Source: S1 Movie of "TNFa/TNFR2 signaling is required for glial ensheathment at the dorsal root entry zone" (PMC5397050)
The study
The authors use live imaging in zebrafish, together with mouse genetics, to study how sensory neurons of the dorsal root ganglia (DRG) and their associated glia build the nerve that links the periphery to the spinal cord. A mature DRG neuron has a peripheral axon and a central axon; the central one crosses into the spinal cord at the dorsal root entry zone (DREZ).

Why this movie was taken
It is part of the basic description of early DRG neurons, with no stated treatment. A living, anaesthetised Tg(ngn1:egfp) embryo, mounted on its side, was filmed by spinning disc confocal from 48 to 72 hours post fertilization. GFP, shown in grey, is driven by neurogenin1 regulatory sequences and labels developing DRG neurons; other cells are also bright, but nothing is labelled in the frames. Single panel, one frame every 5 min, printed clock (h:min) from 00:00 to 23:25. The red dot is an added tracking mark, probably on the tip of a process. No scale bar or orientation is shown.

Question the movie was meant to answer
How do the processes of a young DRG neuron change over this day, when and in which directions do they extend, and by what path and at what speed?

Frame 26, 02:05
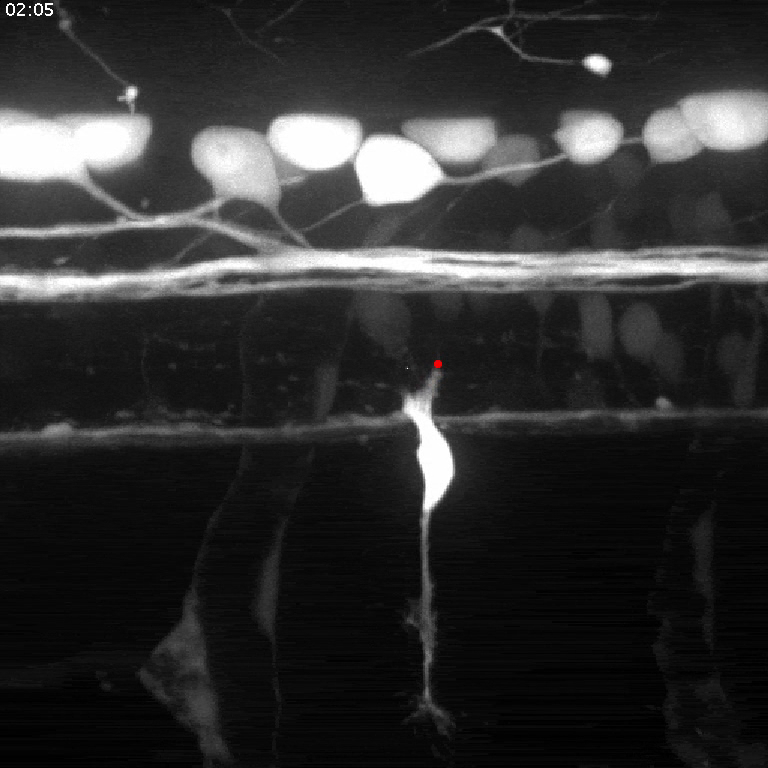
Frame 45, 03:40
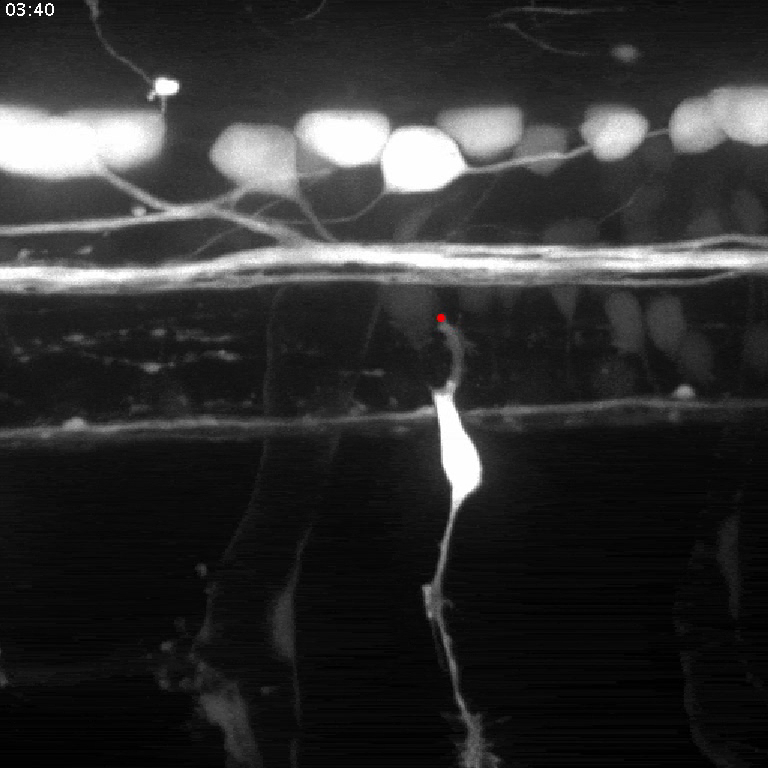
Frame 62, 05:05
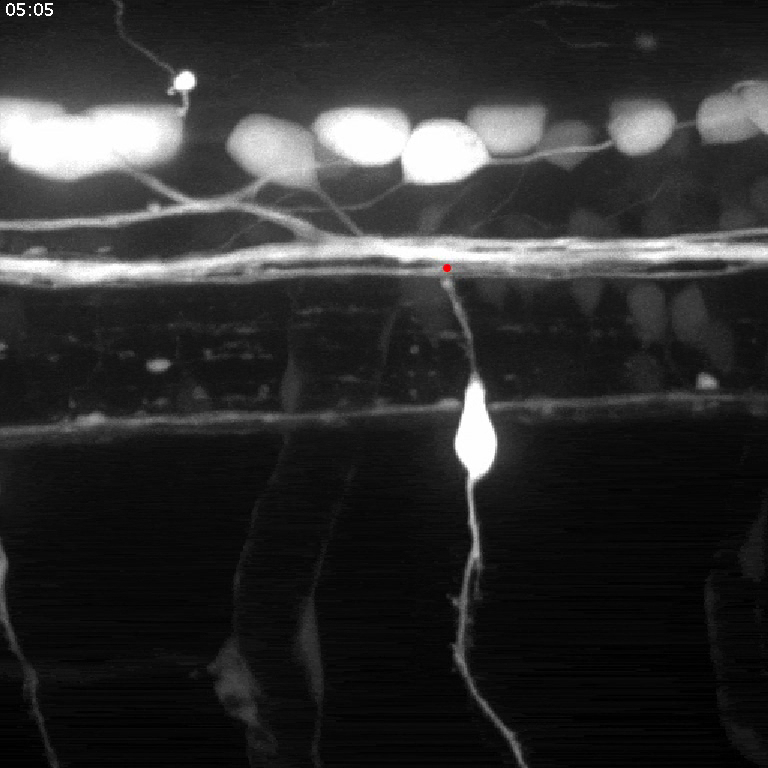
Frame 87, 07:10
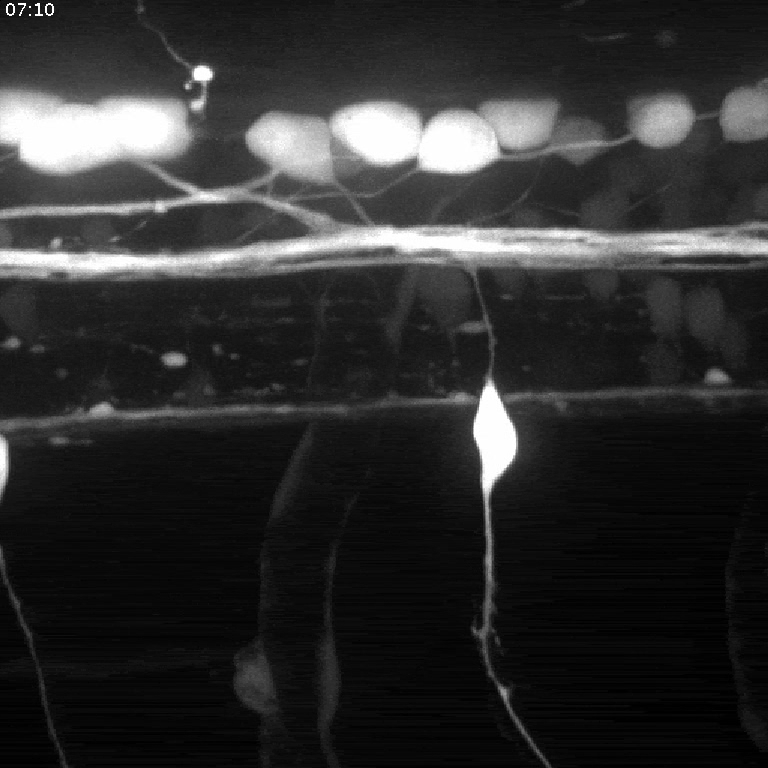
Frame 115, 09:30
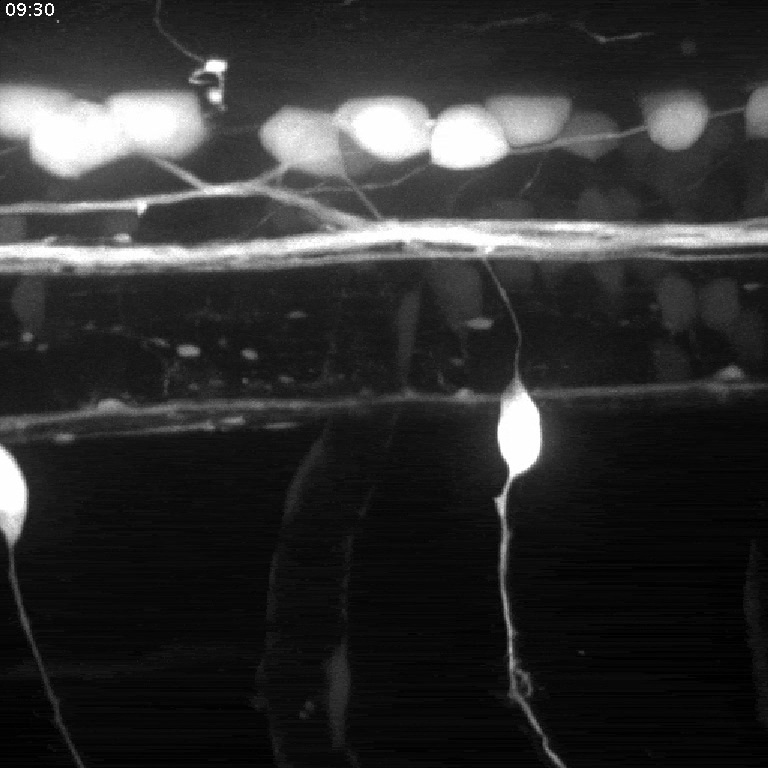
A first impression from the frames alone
Growth-cone-like patches repeatedly appear near the soma and then farther out along an already formed axon. Seen: after the leading growth cone has gone ahead, a second ruffled patch lies on the shaft at 03:40, is farther out by 04:00 and reaches the edge of view by about 04:25. A fork stands about one soma length out at 05:05-05:20. A branched tuft then lies just below the soma at 06:00, another about one soma length out at 06:40, and one farther out at 07:10. Slender shaft is left behind. Established: actin-rich, growth-cone-like waves travel down neurites of cultured neurons. Inference: this may be such a wave in a living sensory axon, renewing the distal growth cone or priming branch sites. The main alternative is a later axon growing along the first, especially as the soma at 00:00 could be two overlapping cells.

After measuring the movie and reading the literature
Ruffled patches come and go along a young axon
On one axon of one living zebrafish sensory neuron, five ruffled growth-cone-like patches appear behind the growing tip, but only one of the five makes net outward progress, and the clearest travelling feature later moves the opposite way, towards the cell body.

What cannot be decided comes first. The movie has no actin or single-cell label, the soma is saturated, and the tip leaves the field at about frame 46. So it cannot show that the patches are actin waves, that only one neurite is present, or that a patch helps the tip grow. Everything below is one axon of one cell.

The first reader saw growth-cone-like patches behind the leading tip and suggested outward waves. The patches are real. I tracked the soma, straightened the axon in all 282 frames and made distance-time plots.

Five episodes occur in frames 43-89. One makes net outward progress: peaks go from 92 px (frame 45) to 282 px (frame 56) behind a growth cone already at the image edge. It is stepwise, with one peak stalling near 160 px while another rises ahead. Its direction test is marginal at a 15 min lag (p=0.05-0.13) and null at 5 min. The other four, at about 80, 28, 95 and 155 px, have no established outward track; a hop from 28 to 95 px is possible. Frames 58-90 show no preferred direction. The reader's own refutation criterion is met for these four.

The strongest travelling feature went unreported. In frames 86-114 a bright spot moves from about 215 to 25 px, towards the soma (5.4 null SD in the core channel; p=0.050 off-axis). The shaft is wider on its soma side in 17 of 17 frames. Windows were chosen after seeing the plots, 42 tests were run, and in one later window the test disagreed with the visible track.

A second neurite remains a serious rival. Parallel strands are visible, wild-type ganglia average about 1.9 neurons, and signal is higher on the soma side of the front in 15 of 17 frames. Against it, shaft brightness shows no lasting rise after the outward patch.

Neither other movie is a fair test, so there is no replication. The neighbouring axon shows inward-drifting bulges by eye only.

The paper measures the dorsal growth cone only. Fig 1A shows a patch and the fork without comment, with times about 2.2 times shorter than the movie clock, so no absolute speed is safe. Figs 2-6 were not opened.

The nearest paper opened, PMC3121664, already describes growth-cone-like protrusions on unconsolidated zebrafish sensory shafts; outward actin waves are known in culture. What is left as new is small: one possible outward traveller and one inward front on a DRG axon, each seen once.

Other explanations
1. Second neurite or later axon along the first. About 27%. For: two parallel strands at f44-46, f62-65 and f86-92, one in the paper's Fig 1A; about 1.9 ngn1+ cells per wild-type DRG at 72 hpf (S6B); the inward front could be a retracting tip; more signal on its soma side in 15 of 17 frames, up to 1.59 fold; brightness at 40-70 px rises from 621 (f47-50) to 1103 (f59-63) and falls to 773 (f64-68). Against: no lasting rise after episode 1: at 100-130 px, 1089 (f43-46), 771 (f47-50), 724 (f55-58), 522 (f64-68), whereas the first tip's arrival raised 220-250 px from 85 to 973 (that value includes the growth cone itself). One soma outline and one central axon are seen, but the soma is saturated.

2. True outward actin wave for episode 1 only. About 18%. For: stepwise outward peaks, growth-cone look, slender shaft left. Against: 1 of 5 episodes; test marginal and null at lag 1; stall at 160 px with another patch ahead; no actin label. Effect on the distal tip cannot be tested: the tip leaves the frame at about f46.

3. Drift, focus or splicing. About 2%. Resolved structures lasting several frames, soma-referenced, no repeated frames. Soma-shape change could shift the origin by perhaps 20 px (estimate).

4. Glia along the axon. About 1%. The ngn1 line marks neurons (S1 Table) and tufts join the shaft; glia seen in S2 might still cause kinks.

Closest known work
NEAREST, opened: PMC3121664, live zebrafish Rohon-Beard sensory neurons. Same: growth-cone-like F-actin protrusions, patches and filopodia on unconsolidated central shafts, fewer with consolidation; interstitial branches on peripheral axons. Differs: neuron type; no travelling patch in the passages read. Left as new: the peripheral axon of a DRG neuron, one possible outward traveller and one inward front, each seen once.

PMC4805541 (opened): growth-cone-like actin waves in cultured hippocampal neurons, nearly always outward, 1-2 per hour, about 2-3 um/min; cites slices (Flynn 2009, Katsuno 2015). Same look and direction as episode 1; differs in system, label and regularity.

PMC5741660 (opened): waves of about 2.2 um/min that pull the tip back and do not boost growth; against 'renewing the growth cone'.

PMC13538037 (opened): actin waves in cultured and slice cortical neurons; inward waves from growth cones under local soma inhibition. Different cell and condition.

PMC5478281 (abstract only): zippering of axon shafts; bears on the two-strand rival.

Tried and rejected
- One continuous outward wave through all tufts: rejected; 4 of 5 have no established outward track and the order is wrong.
- Regular repeated waves: rejected; no direction at f58-90; later windows mixed (f114-136 core inward; f200-282 weakly outward, core p=0.033, integrated p=0.018, uncorrected).
- Second axon as proven: not shown, not excluded.
- Patch arrival followed by tip advance: cannot be run, the tip leaves the field.
- Conversion to um/min: dropped; Fig 1 bar and times disagree with the movie.
- S2 plot as a replicate: dropped, contaminated.
- Correction to my first version: the f93-104 soma-side/distal ratio is 0.88-1.34, not 0.96-1.38; over all 17 frames it is 0.88-1.59.
- A check returned nothing; rerun as a check.

